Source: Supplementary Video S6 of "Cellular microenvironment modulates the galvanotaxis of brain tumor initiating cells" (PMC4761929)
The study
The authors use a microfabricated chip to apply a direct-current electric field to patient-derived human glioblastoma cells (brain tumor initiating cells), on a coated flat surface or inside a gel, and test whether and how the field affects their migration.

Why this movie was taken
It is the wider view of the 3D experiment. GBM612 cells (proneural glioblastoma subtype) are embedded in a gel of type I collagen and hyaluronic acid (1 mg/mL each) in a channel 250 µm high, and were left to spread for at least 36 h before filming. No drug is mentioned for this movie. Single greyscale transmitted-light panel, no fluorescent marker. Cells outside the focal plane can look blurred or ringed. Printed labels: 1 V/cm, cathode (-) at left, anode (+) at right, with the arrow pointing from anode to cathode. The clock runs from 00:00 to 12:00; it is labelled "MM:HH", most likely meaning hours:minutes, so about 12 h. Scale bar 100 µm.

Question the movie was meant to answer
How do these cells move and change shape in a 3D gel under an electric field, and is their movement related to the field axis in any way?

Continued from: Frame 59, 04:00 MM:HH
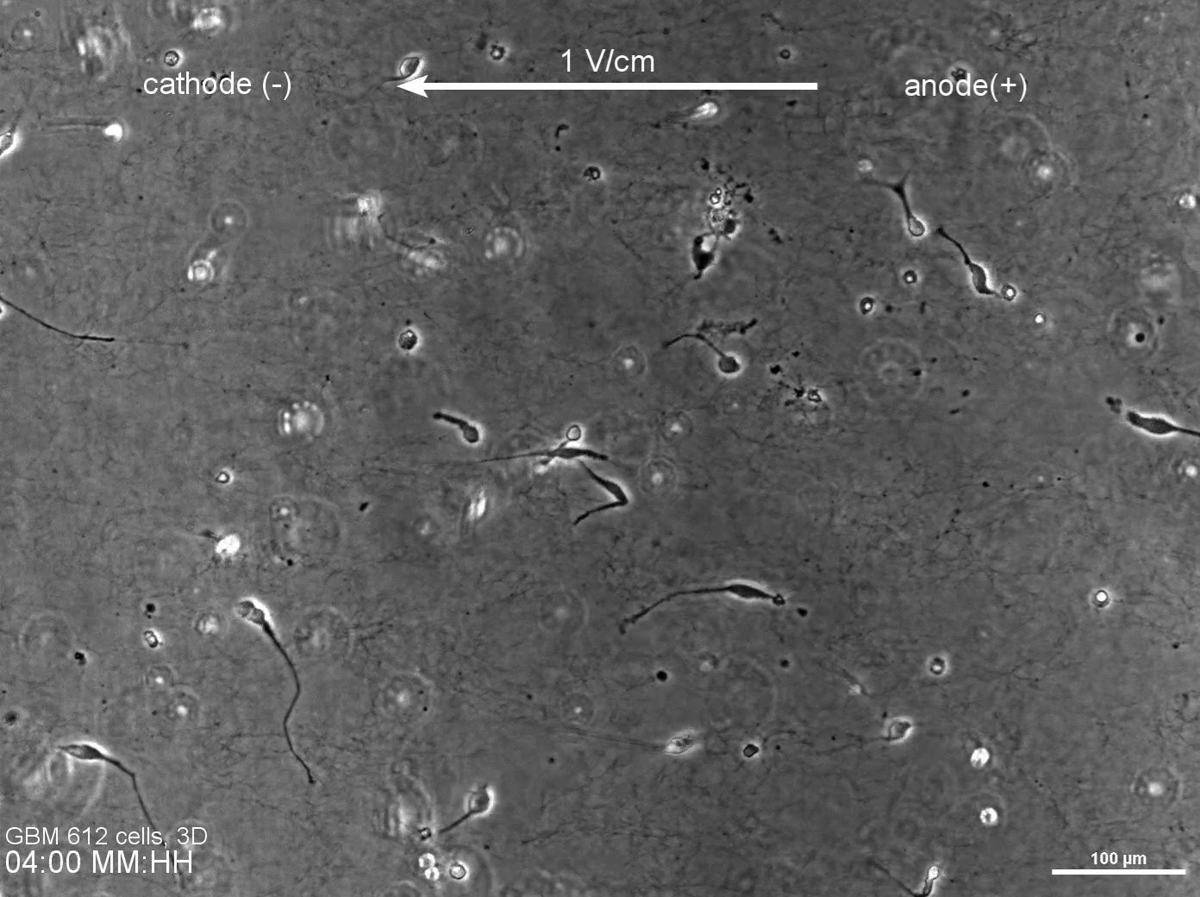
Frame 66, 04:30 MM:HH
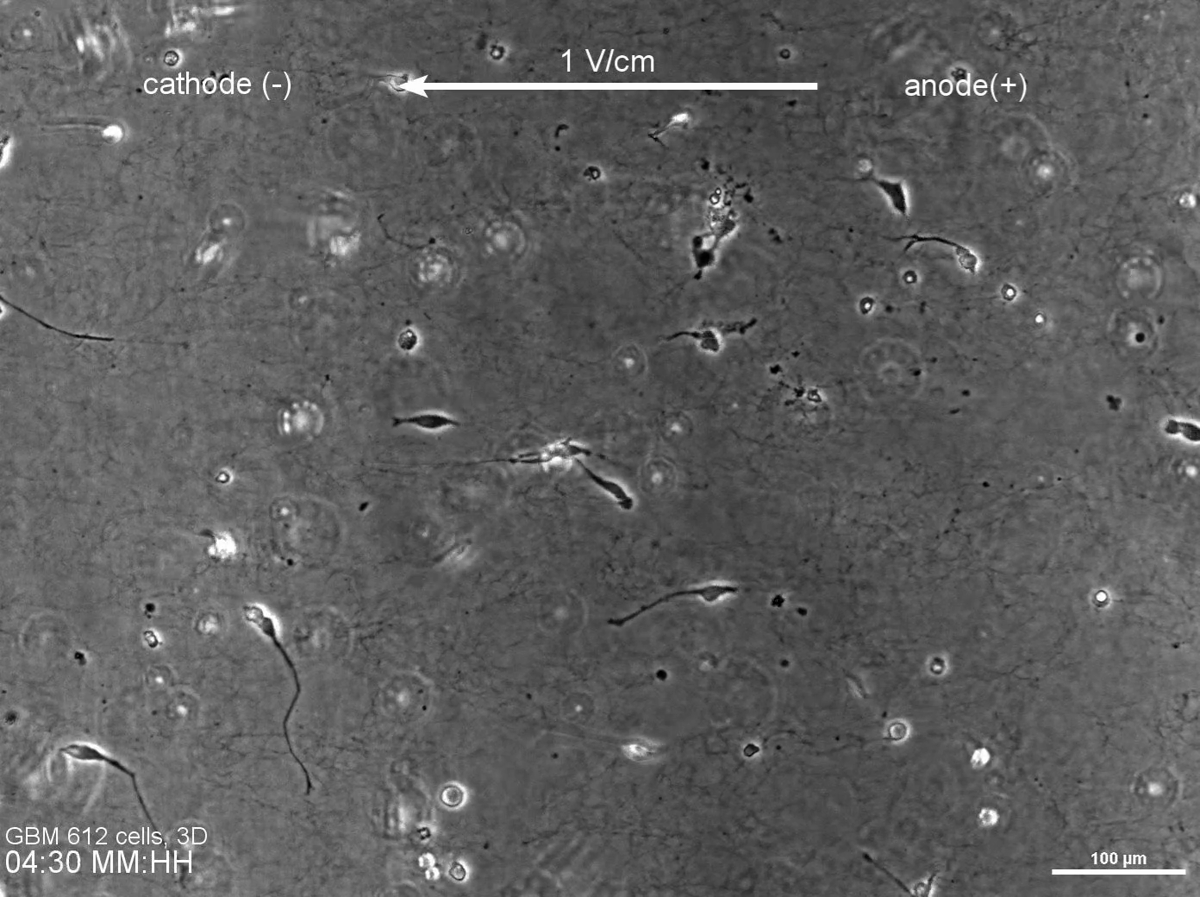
The cathodal trend persists, now mainly through soma transport. Right of mid-field, one soma climbs about 20 µm along its process while the tip stays fixed. The low-field spindle brings its soma about 25 µm cathodeward and withdraws its rear, completing the step its earlier tip extension began. The cell just cathodal of the central group moves tip and soma together by about 30 µm, and its round soma narrows into a spindle. High in the field, a cell moves cathodeward behind a new forked protrusion.

In the central group, the bent cell withdraws its lower cathodal process but keeps the one reaching its neighbours, so cathode-facing protrusions are not always preserved. The stalked cell sinks into the cluster.

Near the anode, two somata move up their obliquely cathodal processes, whereas the cell nearest the anode still moves about 25 µm anodeward. Low down, a cell loses its process and rounds after moving cathodeward, perhaps repolarising or preparing to divide. Two long-process cells near the cathode barely move, so responsiveness remains mixed.

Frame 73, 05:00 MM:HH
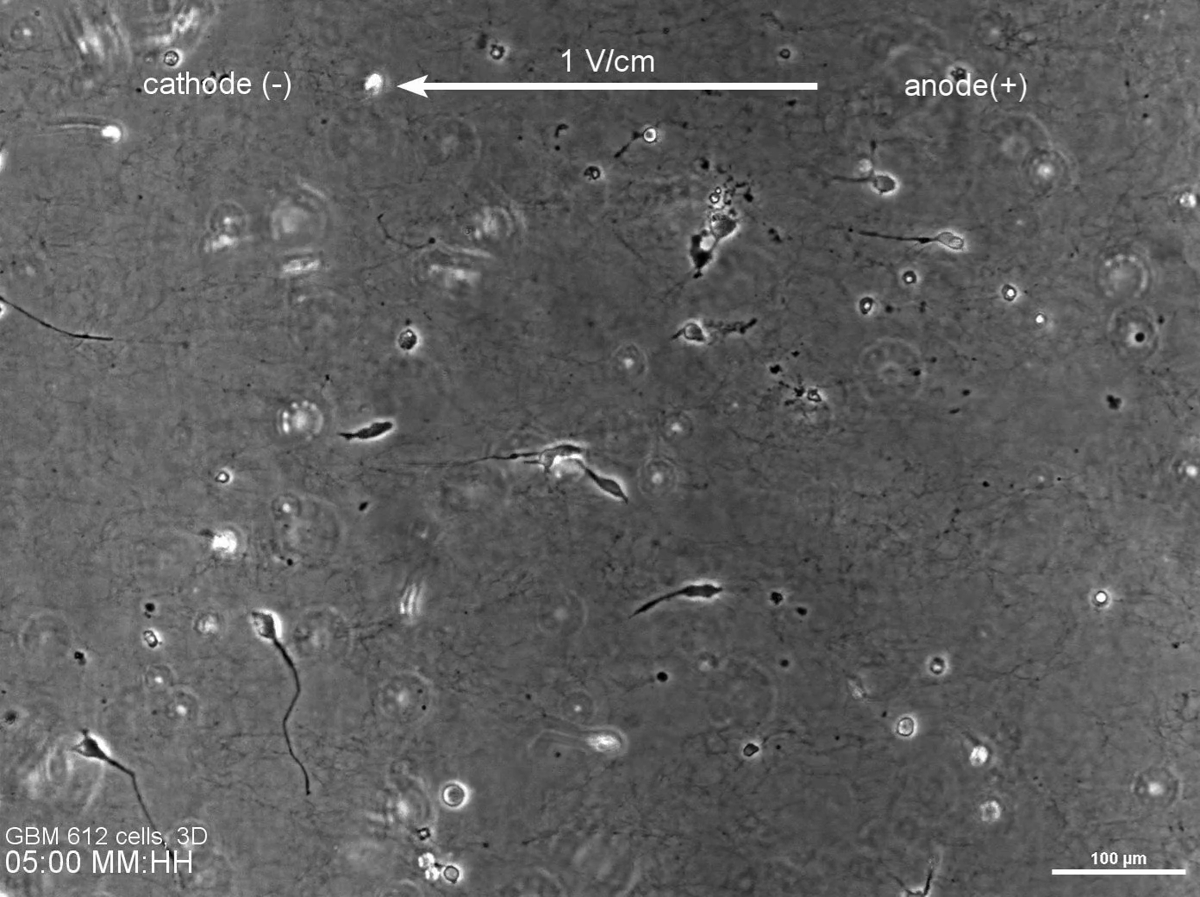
The cathodal trend continues, and the cell just cathodal of the central group shows the cycle clearly within 30 minutes. Its spindle contracts to a round soma, leaving a slender cathodal process, then the soma merges into that process to re-form a spindle about 45 µm farther on. Rounding here is therefore a brief phase of migration, probably a contractile pull of the nucleus, and not loss of polarity or entry into division.

Near the anode, one cell drops the side branch at its fork, straightens its curved process and extends it about 25 µm cathodeward, with its soma trailing by about 15 µm. Its upper neighbour rounds and sends out a new thin cathodal process. Elsewhere, the arrowhead cell and a cell low in the field each advance roughly 20–25 µm the same way.

The low-field spindle retracts its cathodal tip by about 15 µm while its soma still creeps forward, so protrusion is intermittent. The anodeward mover leaves the field, and the two long-process cells near the cathode keep their anodal processes anchored, so responses remain unequal.

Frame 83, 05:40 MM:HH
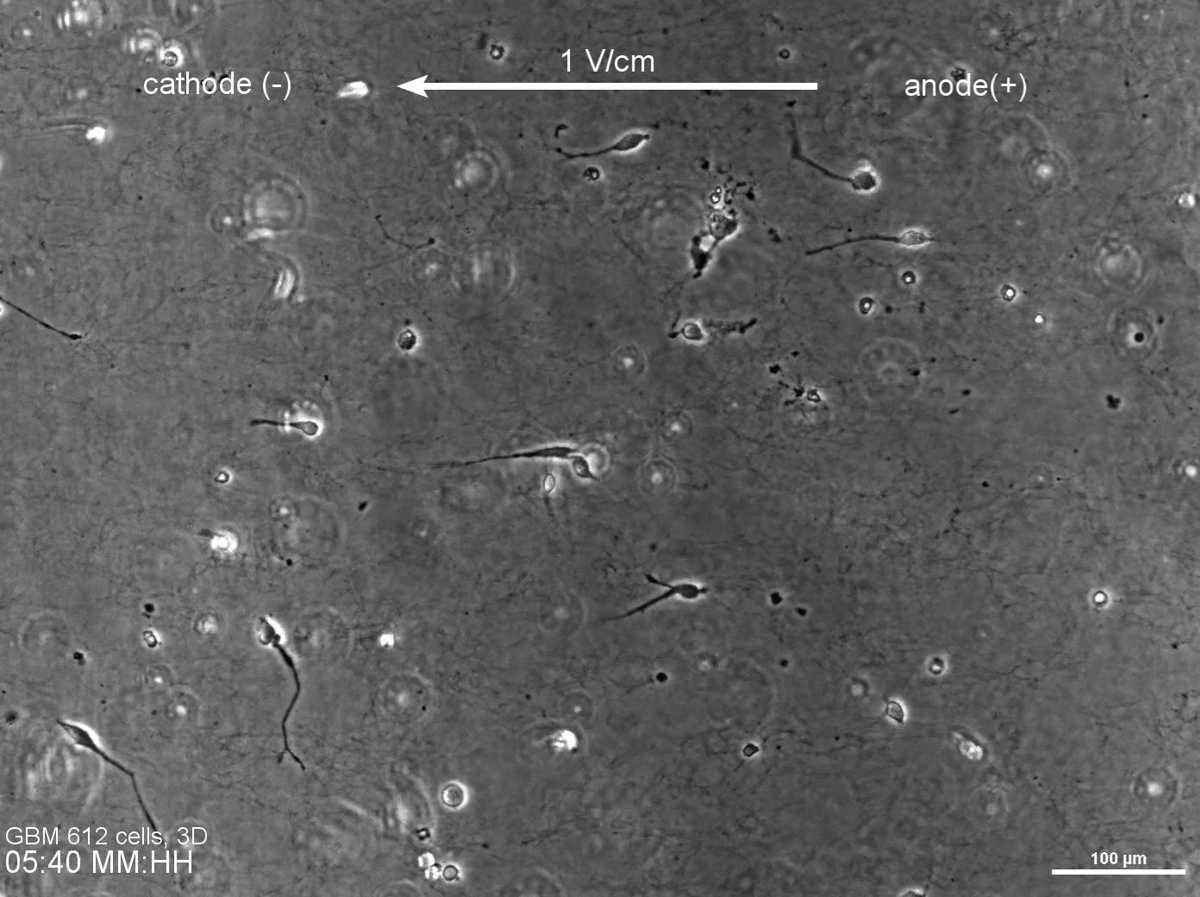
The cathodal trend now reaches cells that had been holding out. Near the cathode, three cells shorten their long anodal processes by about 20–25 µm, one forking at its tip as it withdraws, while the lowest sharpens a cathodal protrusion and its soma creeps the same way. Loss of anodal adhesion probably accompanies this slow repolarisation.

Elsewhere, protrusion leads. A rounded cell high in the field becomes a spindle, its tip gaining about 45 µm cathodeward and its soma about 15 µm. Near the anode, two cells lengthen their processes with somata following; the upper process bends sharply, perhaps along a fibre. The cell just cathodal of the central group advances its soma about 50 µm, compacting midway and then protruding again, and passes a defocused cell unimpeded, presumably at another depth.

The low-field spindle forks, so branch competition begins again. In the central group, the lower cell pulls up its rear, while a small body, possibly the stalked cell, emerges below and protrudes across the field axis.

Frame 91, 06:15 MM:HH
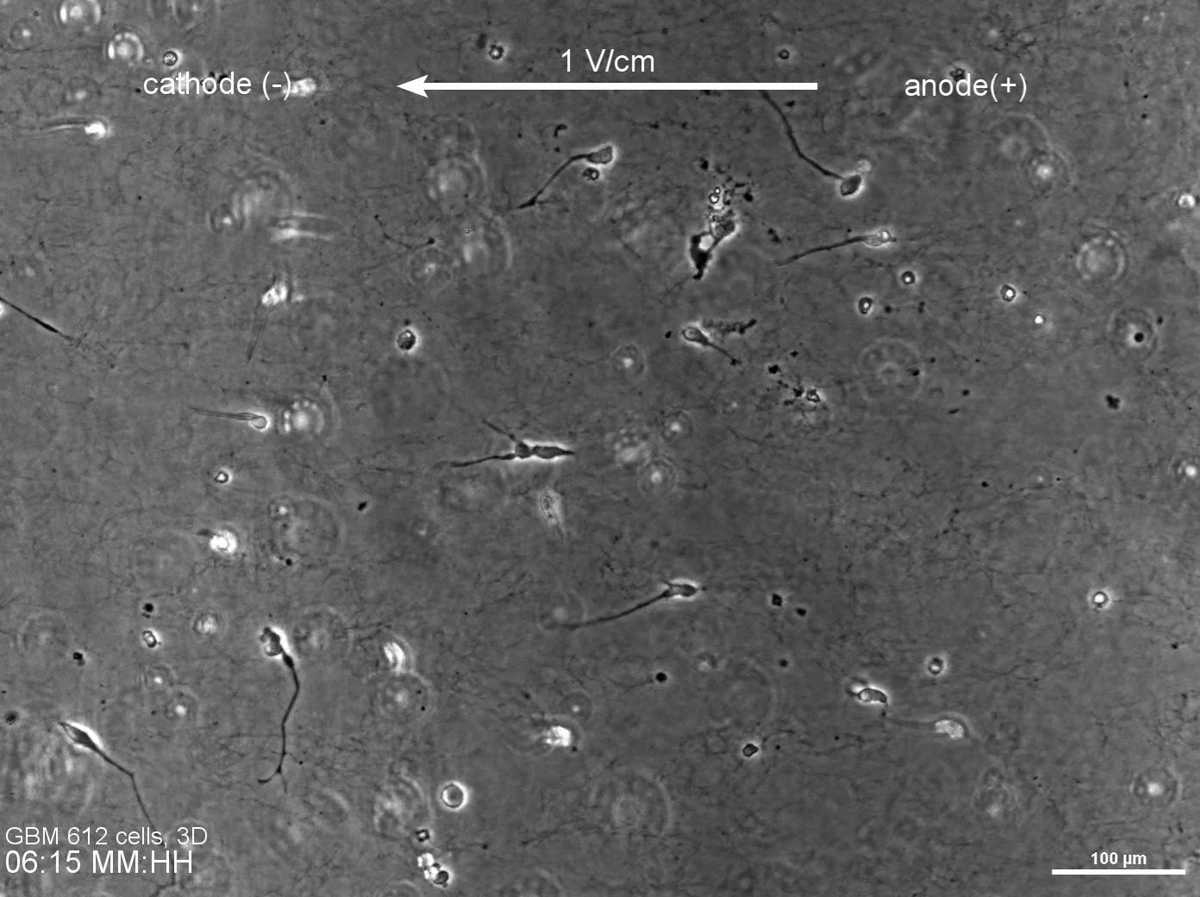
The cathodal bias now shows in which protrusions survive. The forked low-field cell withdraws its upper branch and lengthens the other by about 30 µm toward the cathode, with its soma almost still, so branch competition is settled before nuclear transport. The long-process cell near the cathode with the forked tip drops its anodal prong and bends the other cathodeward. The field probably tips the balance between competing sites of actin assembly, while fibres set the available paths.

Transport continues: the arrowhead cell and the one ahead of the central group each advance about 40 µm. High in the field, a soma follows by about 25 µm as its process swings obliquely cathodeward. Low near the anode, two cells also move cathodeward, the rear one extending a long process.

One cell above the central group opposes this, losing its cathodal process and growing one obliquely anodeward. In the group, the lower soma lines up behind its neighbour, a new cathodal branch emerges, and the small body below blurs, probably by moving in depth.

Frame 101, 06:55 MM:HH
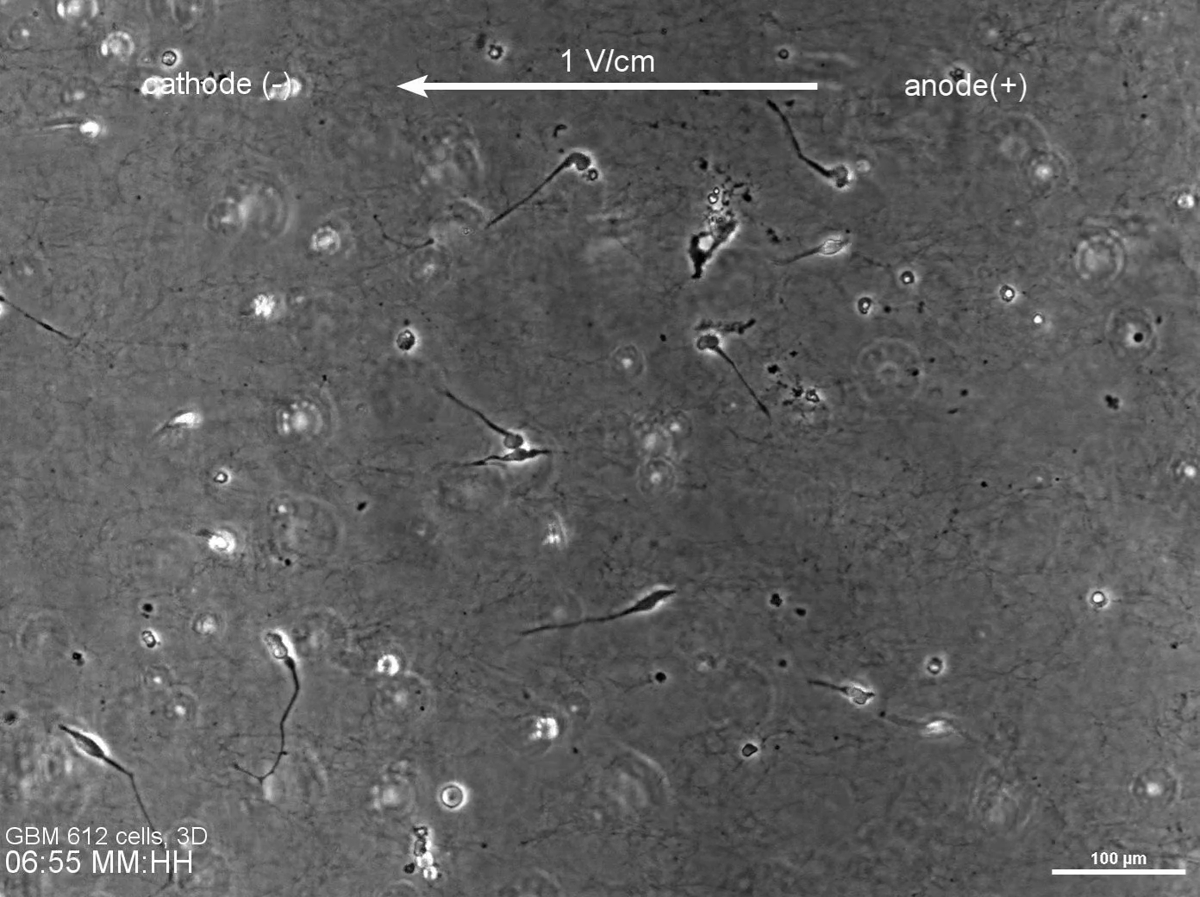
The cathodal bias continues through both halves of the migration cycle. Near the anode, one soma advances about 35 µm while its process tip stays put, as expected if contraction pulls the nucleus toward an anchored front; ahead of the central group, another soma travels about 55 µm into its shortening process. The low-field spindle instead extends its tip by about 25–30 µm, with its soma following by about 20 µm, and the arrowhead cell creeps about 15 µm cathodeward. Low near the anode, a cell grows a new cathodal process, again before much nuclear transport.

In the central group, the upper branch lengthens by about 35 µm and one soma moves onto it, leaving its neighbour with the lower process, so these were probably two cells choosing different paths rather than one cell with competing branches.

Fibres or existing adhesions can still override the field: the cell above the group extends about 45 µm obliquely anodeward, and one soma near the cathode slips back about 10 µm, although its neighbour's anchored process bends farther cathodeward at its tip.

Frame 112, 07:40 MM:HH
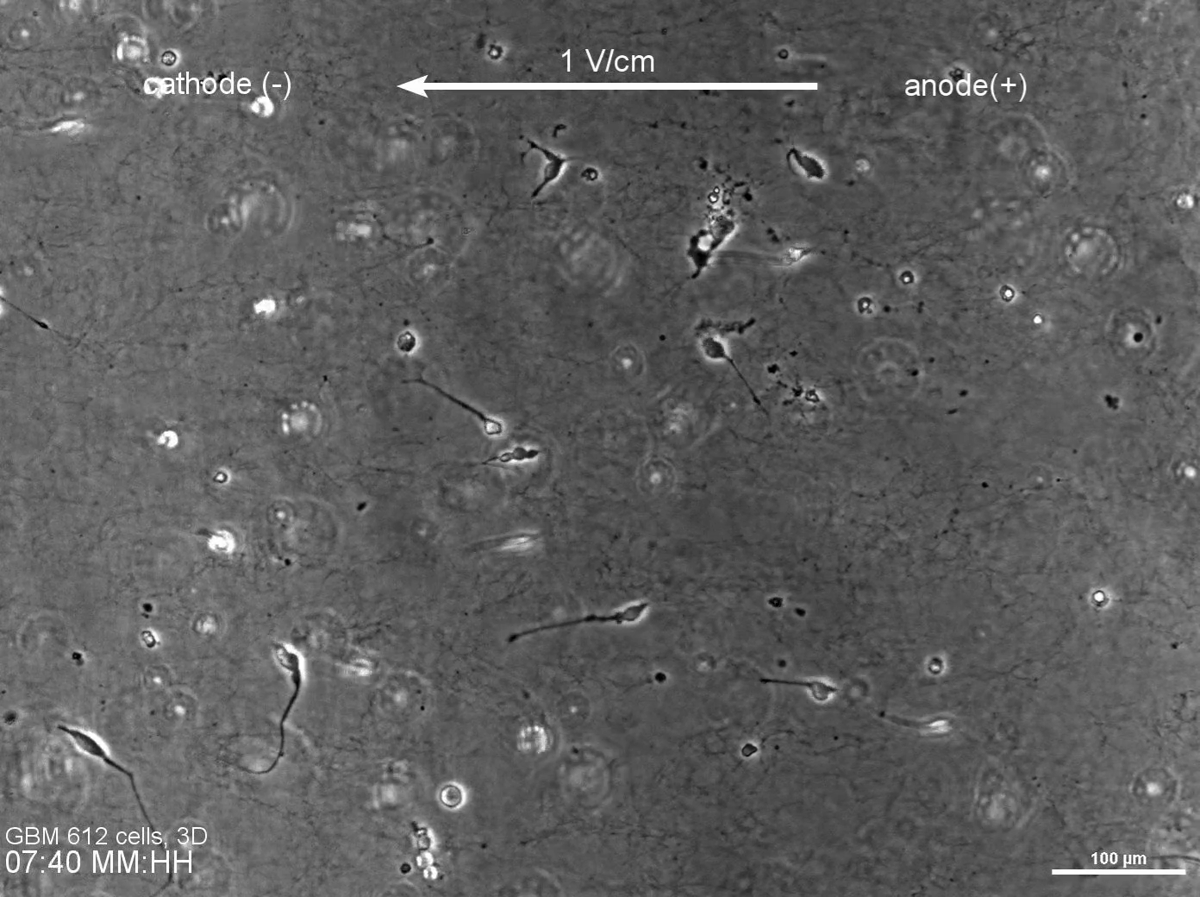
The cathodal bias persists, but individual cells repeatedly rebuild the protrusions that carry it. High in the field, one cell pulls back its long process by about 40 µm and sprouts a second, upper branch by 07:20, while its soma advances about 20 µm; front competition has restarted. Near the anode, another cell's process collapses as its soma moves about 25 µm, leaving a compact body without a long leading process, probably through release of tip adhesion plus contraction.

Coupled advance continues elsewhere. The upper central cell extends its tip and brings its soma about 20 µm forward, separating from its neighbour, which supports two independent cells. Low near the anode, a cell gains about 35 µm at its tip and 25 µm at its soma, whereas its rear neighbour stalls. Two defocused rounded cells elongate along the field and shift cathodeward.

Exceptions remain: the cell above the group keeps its anodal polarity, though its process shortens slightly, and one defocused cell moves about 25 µm anodeward. Near the cathode, the soma slides down its anchored process, so local attachment still sets its route.

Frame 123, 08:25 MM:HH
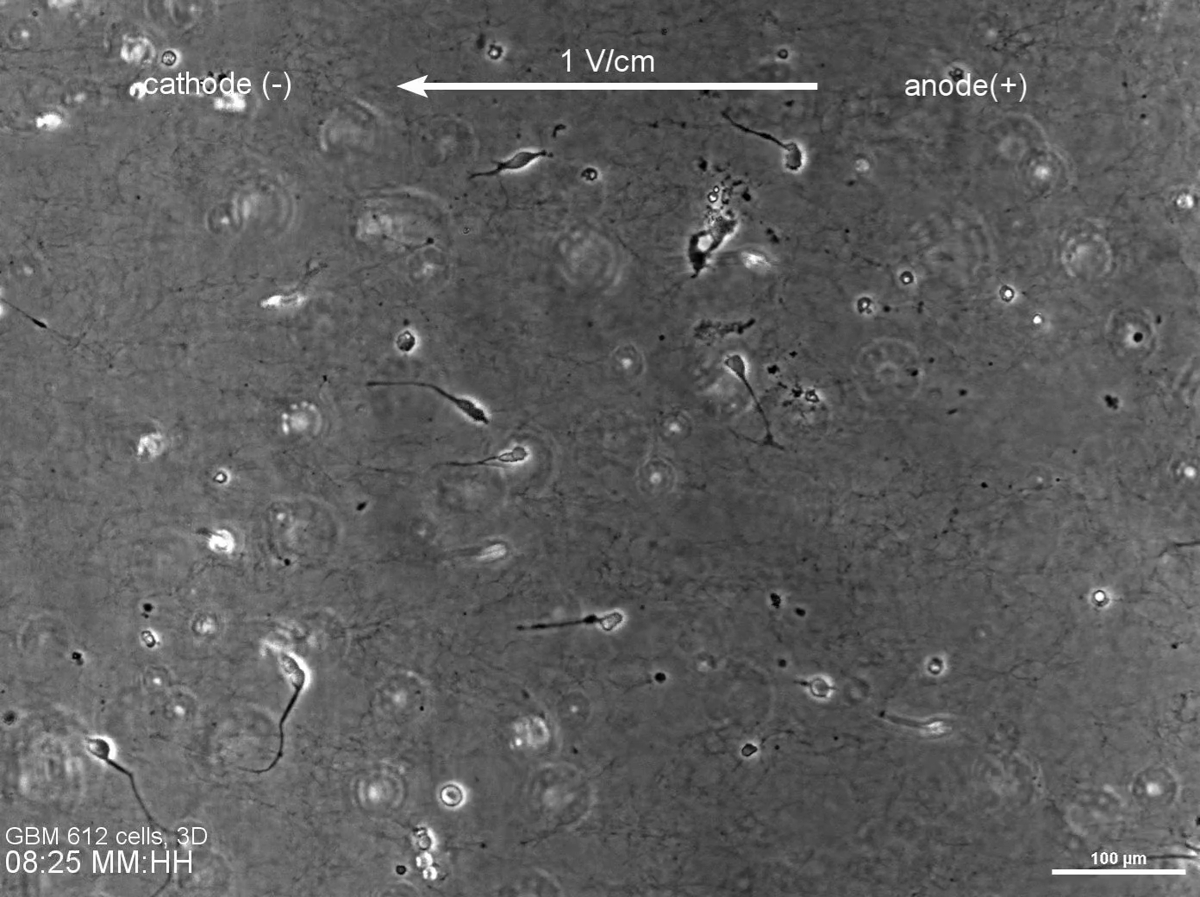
The cathodal bias now shows clearly in how cells re-form their fronts. High in the field, the forked cell settles its competition: the lower branch retracts while the newer upper one elongates, its tip gaining about 40 µm cathodeward, and the soma then slides about 30 µm into it, producing a spindle. Its compact neighbour near the anode, which had lost its process, regrows one about 60 µm long, obliquely cathodeward, with little soma movement. Losing a front therefore does not erase directional preference here, consistent with a cue that keeps biasing where actin protrusions restart.

In the central group, both cells extend cathodeward by about 30 µm; only the upper soma follows appreciably, turning from round to spindle.

Protrusions also fail: low near the anode, one cell withdraws its cathodal process and rounds, its soma stationary. Opposition persists. The cell above the group advances about 20 µm anodeward behind a splayed tip, the lowest cell near the cathode loses its cathodal protrusion and slips back, and a bright cell elongates obliquely anodeward.

